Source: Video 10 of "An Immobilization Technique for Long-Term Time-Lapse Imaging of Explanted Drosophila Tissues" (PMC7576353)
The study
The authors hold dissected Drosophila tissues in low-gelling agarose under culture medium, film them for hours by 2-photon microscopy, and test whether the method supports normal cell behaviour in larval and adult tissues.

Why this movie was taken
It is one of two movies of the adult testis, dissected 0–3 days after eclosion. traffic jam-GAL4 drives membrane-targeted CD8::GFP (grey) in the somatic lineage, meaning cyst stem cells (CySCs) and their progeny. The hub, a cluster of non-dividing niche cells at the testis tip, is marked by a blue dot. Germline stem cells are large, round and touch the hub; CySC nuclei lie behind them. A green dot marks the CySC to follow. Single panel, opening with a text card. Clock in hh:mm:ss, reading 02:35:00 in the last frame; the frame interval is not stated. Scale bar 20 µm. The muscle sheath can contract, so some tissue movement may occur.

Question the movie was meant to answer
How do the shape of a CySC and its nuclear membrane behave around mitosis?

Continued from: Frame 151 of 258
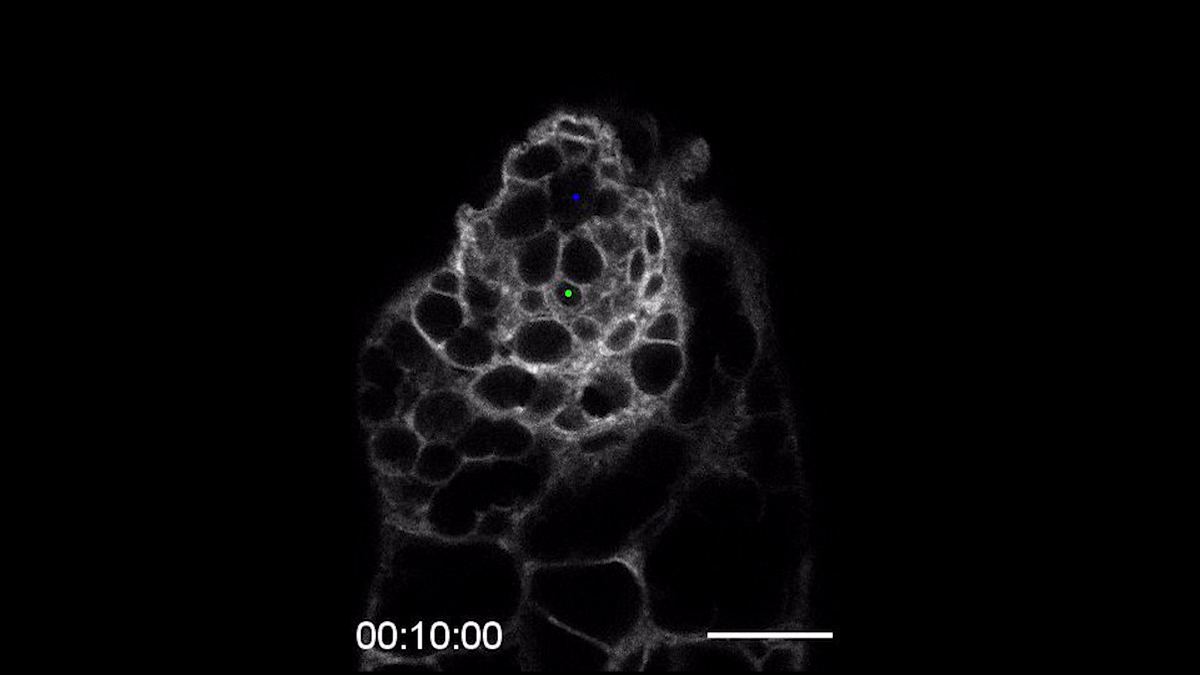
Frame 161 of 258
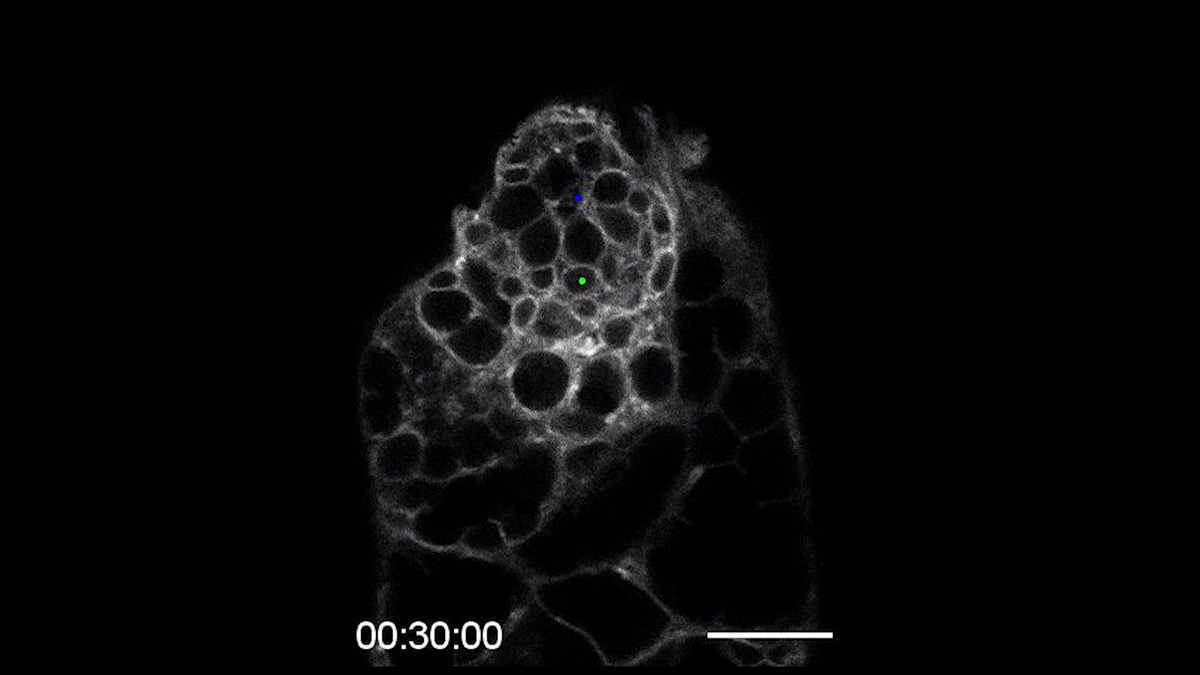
The marked CySC remains in interphase, or at most is approaching mitosis: through 30 minutes it has neither rounded up nor cleaved. Its nucleus keeps a CD8::GFP rim that can be followed all the way round at each time point, including 20 minutes, so there is no sign of envelope breakdown. The nuclear profile widens from about 5 µm in the first 15 minutes to about 6 µm at 20 and 5.4–5.7 µm at 25–30. That could be nuclear growth before division, but a different cut through the nucleus could also explain it.

The tip keeps shifting through the plane: the two hub-adjacent germ cells lengthen at 20 minutes and round again. Despite this, the seam between those germ cells persists from hub to CySC, further favouring a niche extension. Rimmed somatic nuclei lie on both sides of the CySC for much of this interval and are narrower than its own, about 3.5–4.5 µm. Labelled membrane now reaches the marked hub position, probably CySC processes at the hub's edge.

Bright puncta lie near the CySC nucleus at 20–25 minutes. Similar ones were already present in the somatic cytoplasm from clock zero, so they are probably a standing feature, possibly endosomes carrying CD8::GFP.

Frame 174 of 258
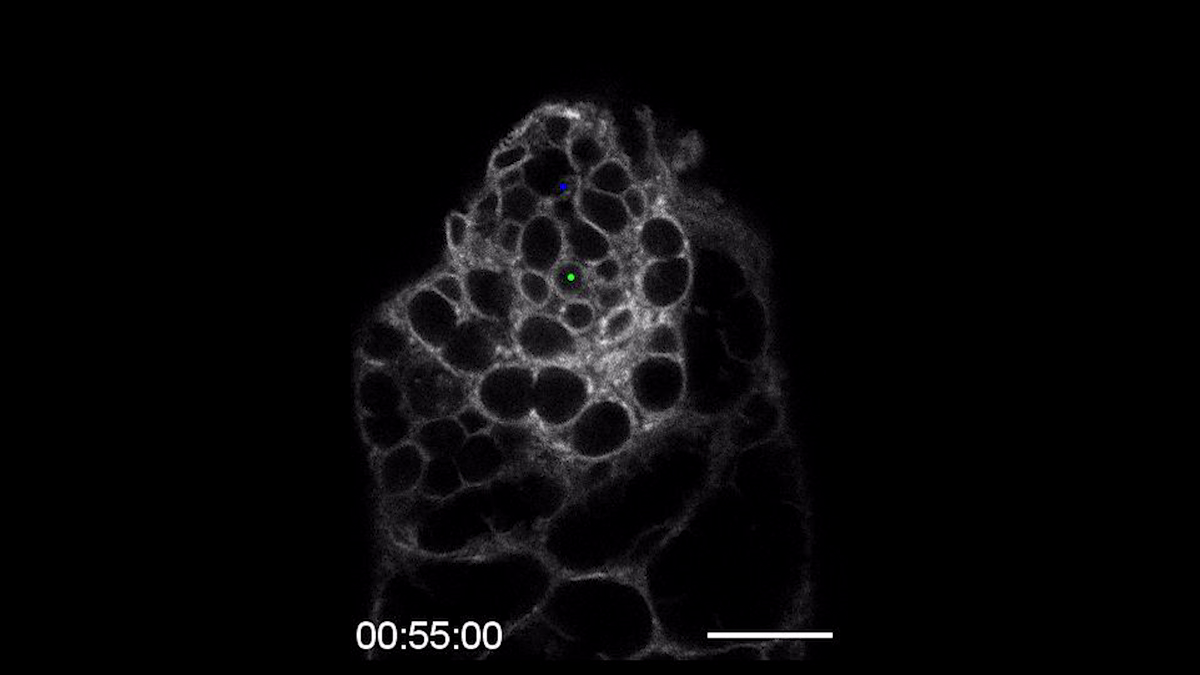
The marked CySC still shows no cleavage at 55 minutes, and its nucleus keeps a closed CD8::GFP rim throughout. The nuclear profile measures about 5.2–5.6 µm from 35 to 55 minutes, without falling back to the 5 µm of the opening time points. A profile that stays slightly larger in a shifting tissue favours some nuclear growth before division, although a single plane cannot prove it. At 55 minutes the nucleus is nearly circular within a pale, rounded band of membrane; this may be an early step of rounding, but no separate outline of a rounded cell body is clear.

The seam to the hub persists between the two germ cells, so a niche extension remains plausible. Two rimmed somatic nuclei, about 3.5–4 µm across, flank the CySC at about 6 µm on either side at most time points and serve as landmarks.

Farther back, two germ cells joined by a notched waist appear, separate and rejoin as the plane shifts. They are probably cyst sisters sharing a somatic wrapping, not a cell in cytokinesis. Bright puncta remain in the somatic cytoplasm, consistent with ongoing endosomal traffic rather than an event tied to this CySC.

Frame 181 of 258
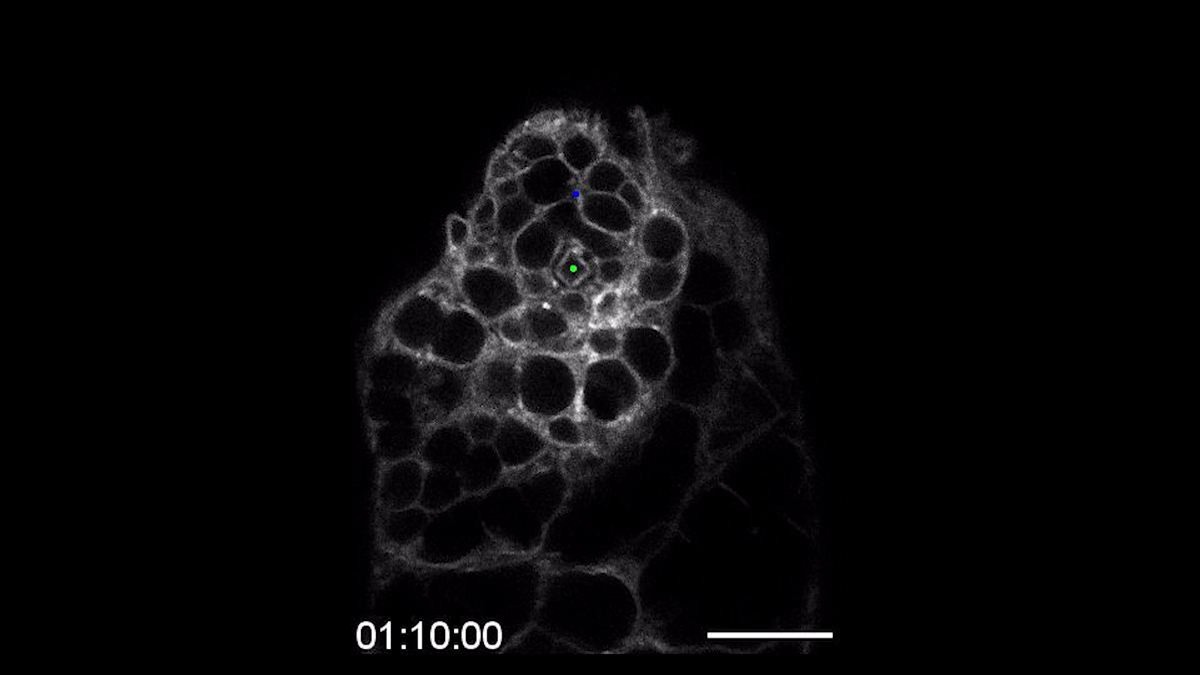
The marked CySC has probably entered mitosis, and its nuclear membrane changes shape without disappearing. At 60 minutes the smooth rim has become ragged and buckled, with layered membrane just outside it, but it still encloses a dark interior about 5 µm across. At 65 minutes the inner membrane is a narrow lens, about 3 by 5.5 µm, with its long axis pointing toward the hub. By 70 minutes it is a diamond about 5 µm from corner to corner, inside a compact body 7–8 µm across with paler layers and a darker gap between the two outlines.

The outer line is probably plasma membrane of the rounded cell together with the germ cells' wrapping; the inner one is probably nuclear envelope and adjoining ER pulled into points by spindle poles. Drosophila neuroblasts behave alike: CD8::GFP marks a continuous membrane around their spindle, made of multilayered, fenestrated sheets whose pores have come apart [PMC8491657]. A rim is present at each five-minute point here, which supports envelope retention, though a brief loss between images cannot be excluded.

A bright membrane patch gathers on the hub-facing side at 65 minutes, at the tip of the lens, and labelled membrane still caps that side at 70, but the seam to the hub is no longer clear, either withdrawn or out of plane. Rimmed somatic nuclei still flank the cell on both sides, so its change is its own and not only a shift of the tissue. No cleavage is visible yet.

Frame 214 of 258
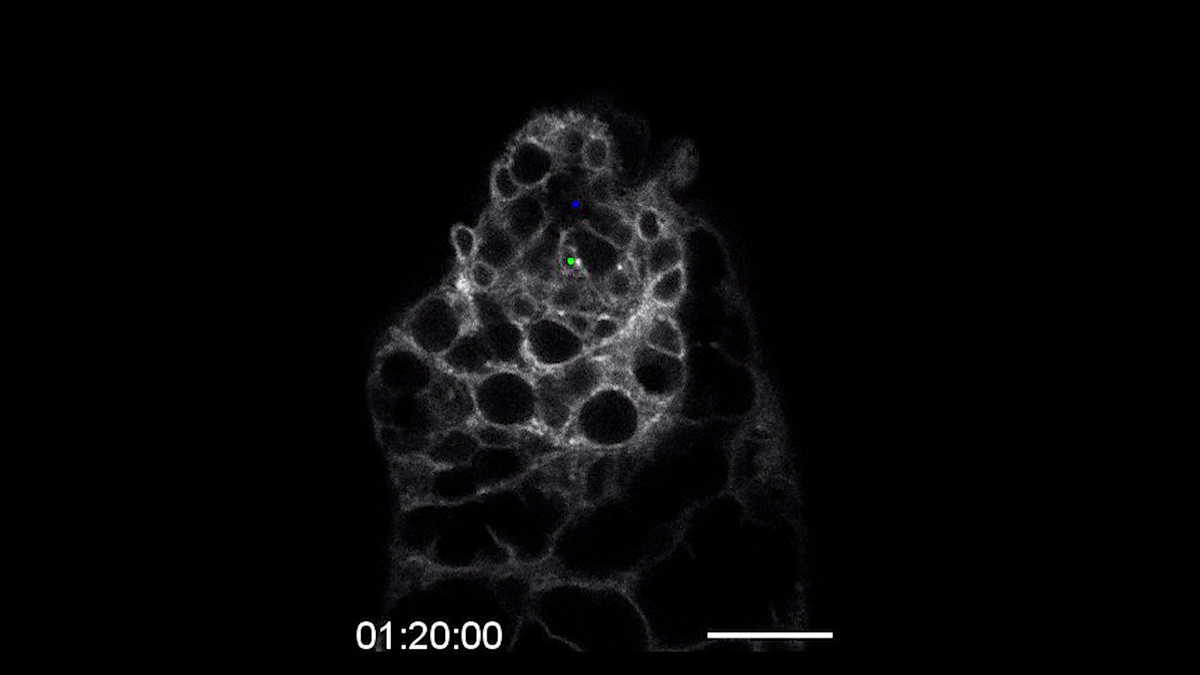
The marked CySC is still in its rounded, double-outlined mitotic form at 75 minutes and has lost it by 80. The authors pause at 70 minutes to label the compact cell "CySC division". Five minutes later the inner CD8::GFP membrane is smaller and rounder, roughly 3–4 µm across, inside an outer outline of about 7 µm drawn to a point toward the hub, with pale layers between. Membrane therefore still surrounds a central compartment. The diamond may have been cut nearer its end, or the envelope may be closing around one forming daughter nucleus; one plane cannot decide.

At 80 minutes the marker sits on a small, poorly outlined pocket, 3 µm or less across, tapering hubward beside a large germ cell. Division most likely happened between these two images, but no furrow or pair of daughters is visible. A bright CD8::GFP spot lies against the pocket. That could be membrane gathered at a closing furrow or midbody, but puncta were common before mitosis and another lies nearby, so endosomes remain possible.

The cell is about 9 µm from the hub at both times, against 12 at 70. Germ cells and somatic nuclei across the tip also changed outline, so tissue shift probably explains the approach and may have carried the cell partly out of plane. The missing rounded form at 80 therefore cannot count as envelope breakdown.

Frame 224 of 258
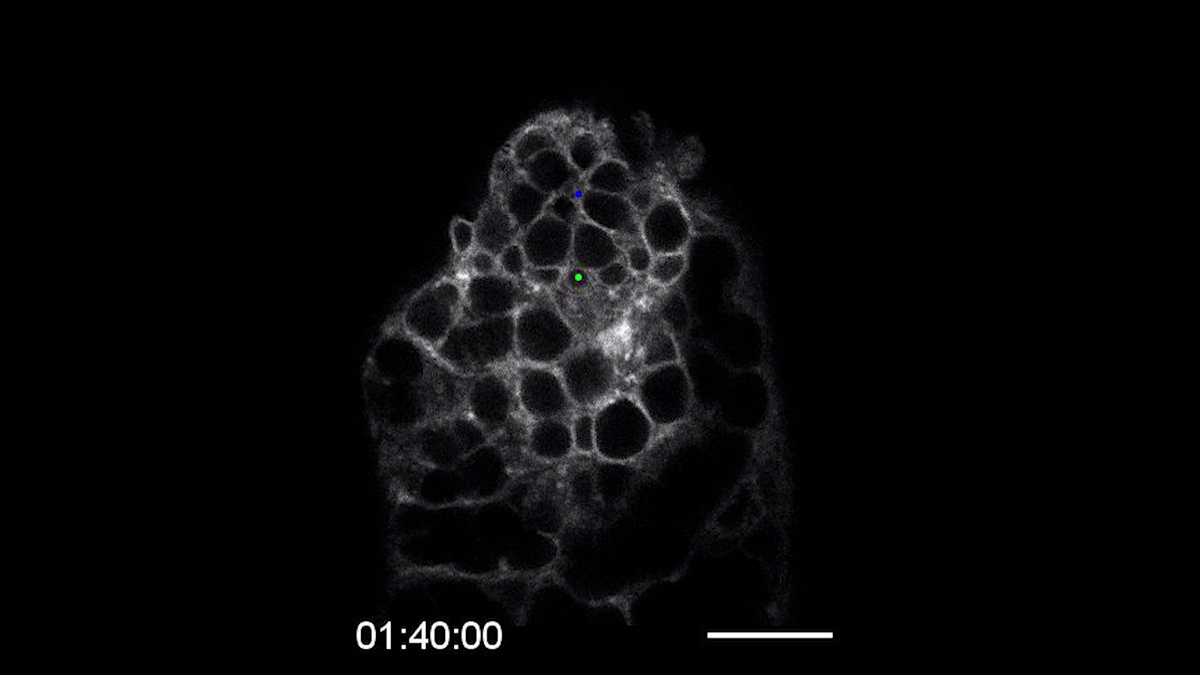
The marked CySC is probably past cleavage and rebuilding an interphase nucleus, although this plane shows neither a furrow nor a clear pair of daughters. The compact, double-outlined mitotic form does not return through 100 minutes. Instead, by 85 minutes the marker sits in a small dark compartment with a CD8::GFP rim all the way round, about 3.7 µm across at 85–90 and 4 µm at 100, compared with more than 5 µm before mitosis. A small, closed nucleus is what a new daughter should have.

Rimmed compartments flank it at about 5–6 µm on one or both sides. Similar ones stood in the same positions before and during mitosis, so they are more probably the same neighbouring somatic nuclei than the sister, which may lie out of plane.

The bright spot beside the marker persists at 85 minutes and is gone by 90; two fainter puncta on the other side at 95 are probably separate. A short-lived midbody or a passing endosome would both fit. In the authors' other CySC movie a similar bright body lies between the two tracked daughters about 20 minutes after they separate, which favours a division remnant somewhat.

The marked site lies about 13–14 µm from the hub again, so its approach at 75–80 minutes was probably tissue shift. A seam between two germ cells again joins hub and marker, so niche contact could have been kept or restored. The bright somatic patch farther back probably reflects stacked membranes brought into plane.

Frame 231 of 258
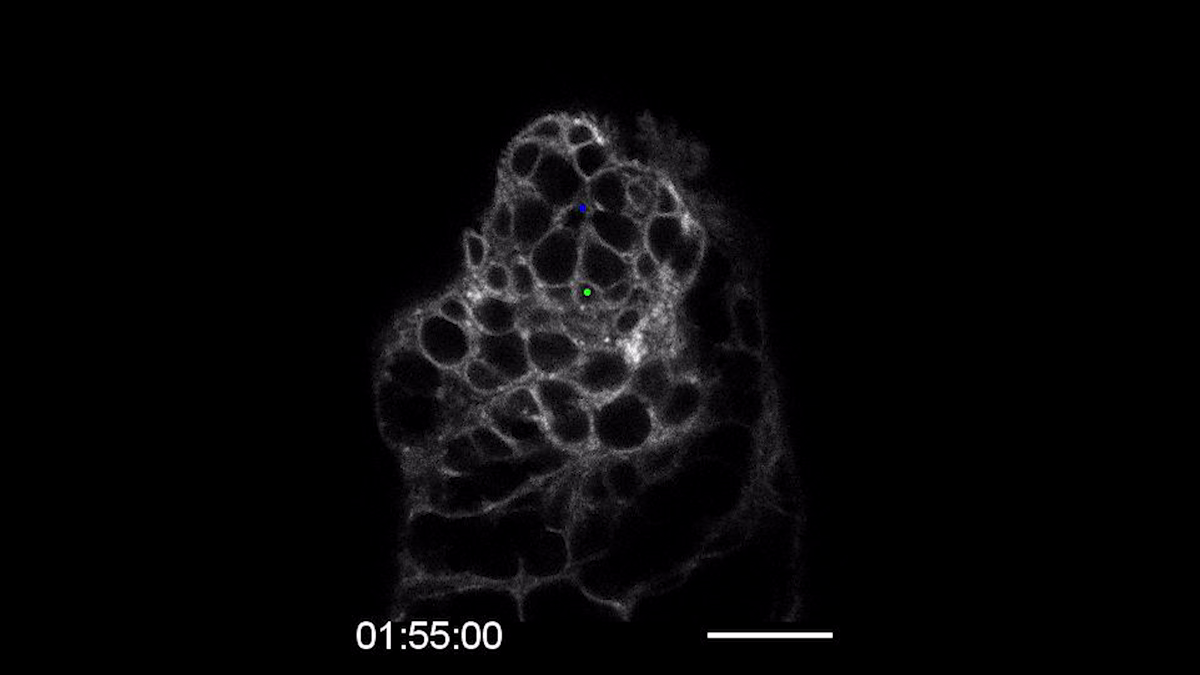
The marked CySC has most likely finished dividing, and its daughter nucleus is enlarging among its neighbours. The dark compartment under the marker, about 3.7–4 µm across inside its CD8::GFP rim over 85–100 minutes, measures about 4.5 µm at 105–110 and 4.1 µm at 115, with the rim closed throughout. Growth after division is expected as chromatin decondenses and the nucleus takes in protein, though the smaller last value shows how far the plane of section can alter the profile. It stays below the 5 µm or more of the premitotic nucleus.

Two oval rimmed compartments, about 3.5–4.5 µm across, remain on either side of it behind the hub-adjacent germ cells. Because compartments of the same size held these positions before mitosis, they are probably long-standing neighbours; the sister nucleus is not identified. The smaller ones behind at 105–110 minutes give way to granular somatic cytoplasm by 115, probably as the plane shifts.

The cell stays about 13–15 µm from the hub, and the seam toward it persists, so niche contact remains plausible.

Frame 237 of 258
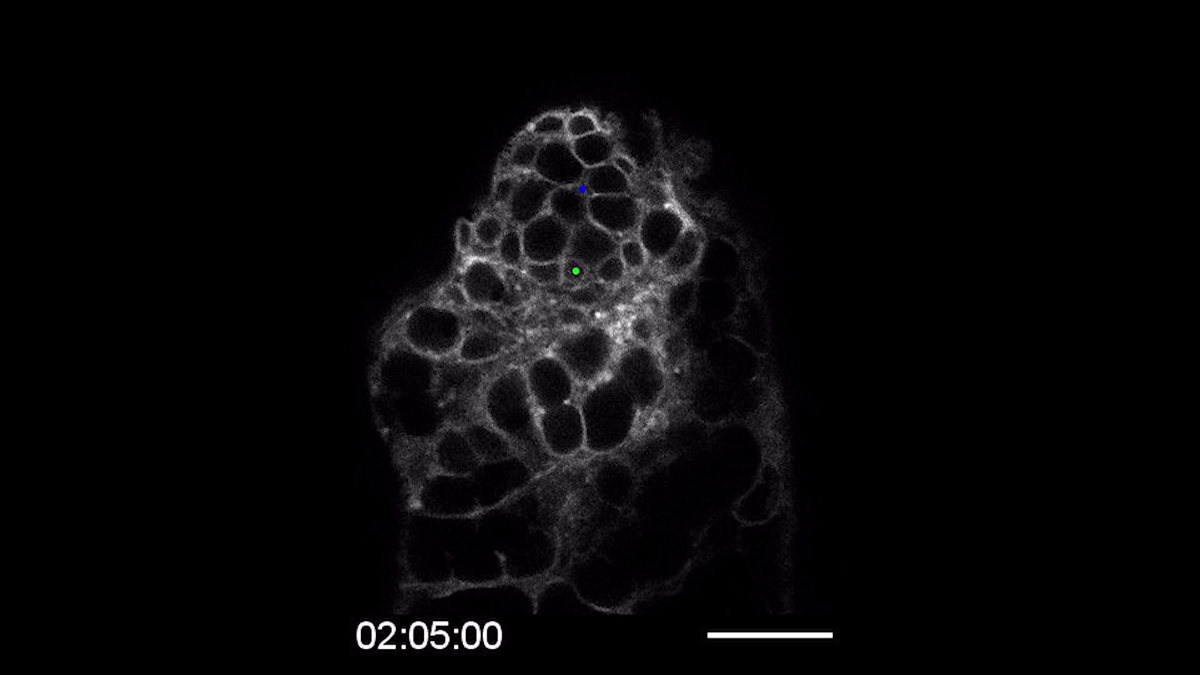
The marked CySC remains in interphase, about 50 minutes after its mitotic form was last seen, with no rounding and no double membrane outline. Its small nuclear region turns hazy at 120 minutes and is faintly rimmed and partly hidden by the marker at 125. Because the germ cells at the tip blur and then sharpen over the same interval, this is probably tissue moving through the plane rather than loss of the nuclear envelope.

The two CD8::GFP-rimmed compartments flanking it persist, and the one that was vague becomes a clear profile about 4 µm across by 125 minutes. They still match, in place and size, the somatic nuclei that flanked the cell before it divided, which supports both being stable neighbours rather than the sister.

At 125 minutes an unlabelled profile is clearly enclosed between the marked hub position and the germ cells in front of the CySC. It enlarges from a small dark wedge seen there before, and could be a germ cell or a lobe of the equally unlabelled hub. The somatic seam bends around it, so the earlier straight path probably reflected the plane of section. Niche contact remains plausible.

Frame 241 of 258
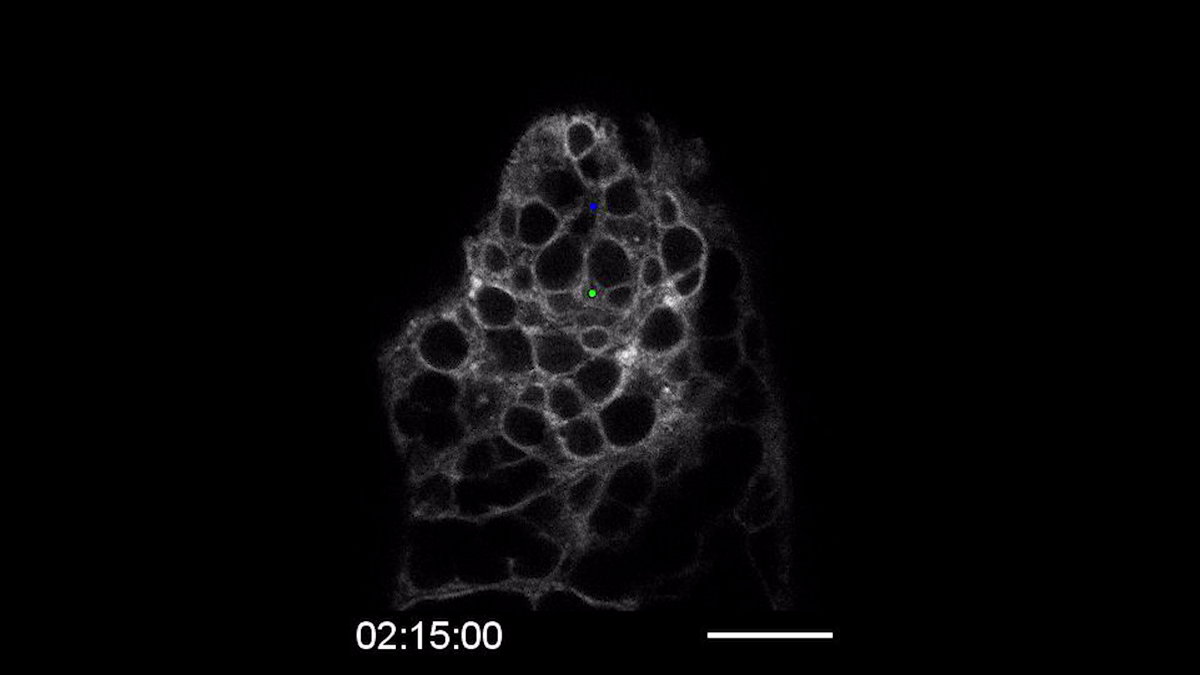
The marked CySC stays in interphase through 135 minutes, with no second rounding and no double membrane outline. Its own nuclear region is largely hidden by the marker, so its CD8::GFP rim cannot be judged here. The two rimmed compartments beside it are still present: both are crisp at 130 minutes, then one turns greyer while the other stays clear. That fits stable somatic nuclei cut at different depths, as expected for the neighbours that flanked the cell before mitosis.

The tissue again moved through the plane. Behind the CySC, granular somatic cytoplasm is replaced within five minutes by large germ cells and small rimmed nuclei, too abruptly and widely for individual cells to have moved. By 135 minutes a flattened, rimmed compartment lies just behind it, probably another somatic nucleus.

The unlabelled profile between hub and CySC narrows to a dark wedge by 135 minutes. It could be a germ cell cut near its edge or part of the hub, whose marked position it nearly reaches. A straighter somatic seam again runs hubward between two elongated germ cells. Niche contact remains plausible, with the marked cell still about 14 µm from the hub.

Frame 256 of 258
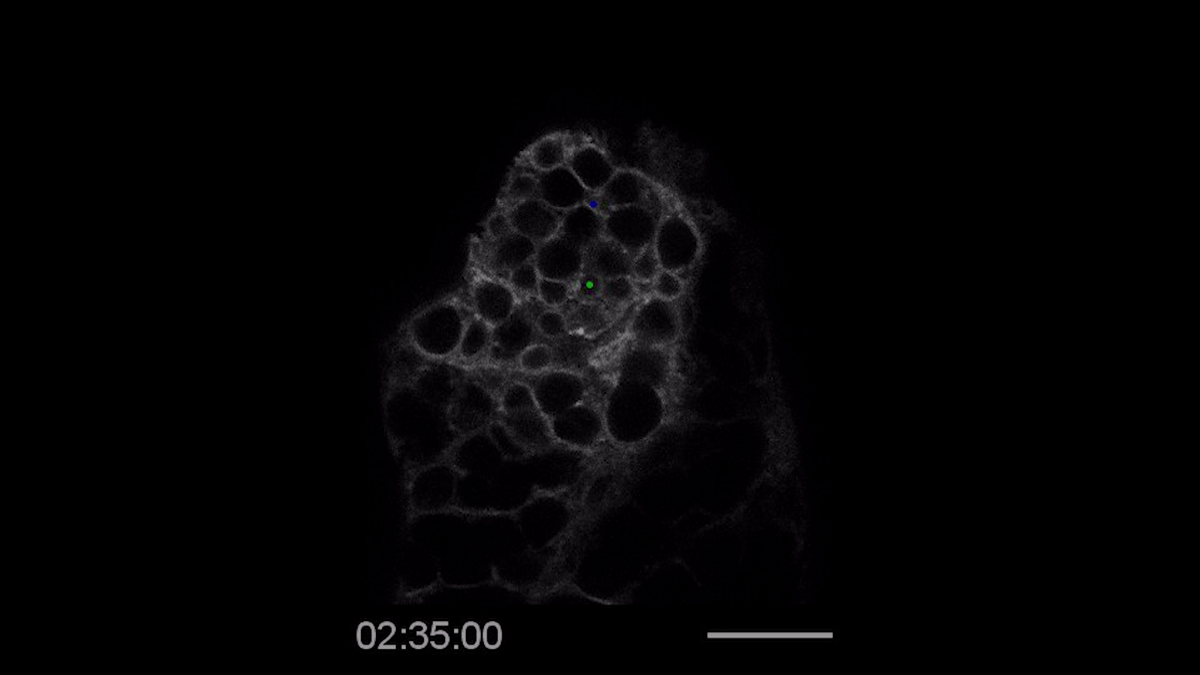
The marked CySC ends the recording in interphase, 80 minutes after its mitotic form was last seen, with no second rounding or double membrane outline. Its nucleus is mostly hidden at 140–145 minutes but is clear again at 150–155 as a dark compartment about 4.3 µm across with a closed CD8::GFP rim, which shows that the earlier poor rim was not lasting envelope loss. The two rimmed compartments flanking it return by 145 minutes, after one is replaced by granular cytoplasm at 140, and are still there at 155. They are probably the neighbours present before mitosis; the sister remains unidentified. The final dimming is the movie fading out.

An unlabelled profile, germ cell or hub, again lies between the hub mark and the germ cells ahead of the CySC, so niche contact remains plausible but unproven. The bright, curved membrane behind the CySC at 155 minutes is probably stacked somatic membrane.

Overall, the movie supports a spread CySC rounding for mitosis and then settling back among its neighbours. Membrane encloses the nuclear region at every image from the buckled rim at 60 minutes to the double outline at 75, and a small rimmed nucleus is present from 85. This fits the authors' conclusion of envelope retention; the gap at 80 minutes and the unseen cleavage leave passage into two daughters unproven here.

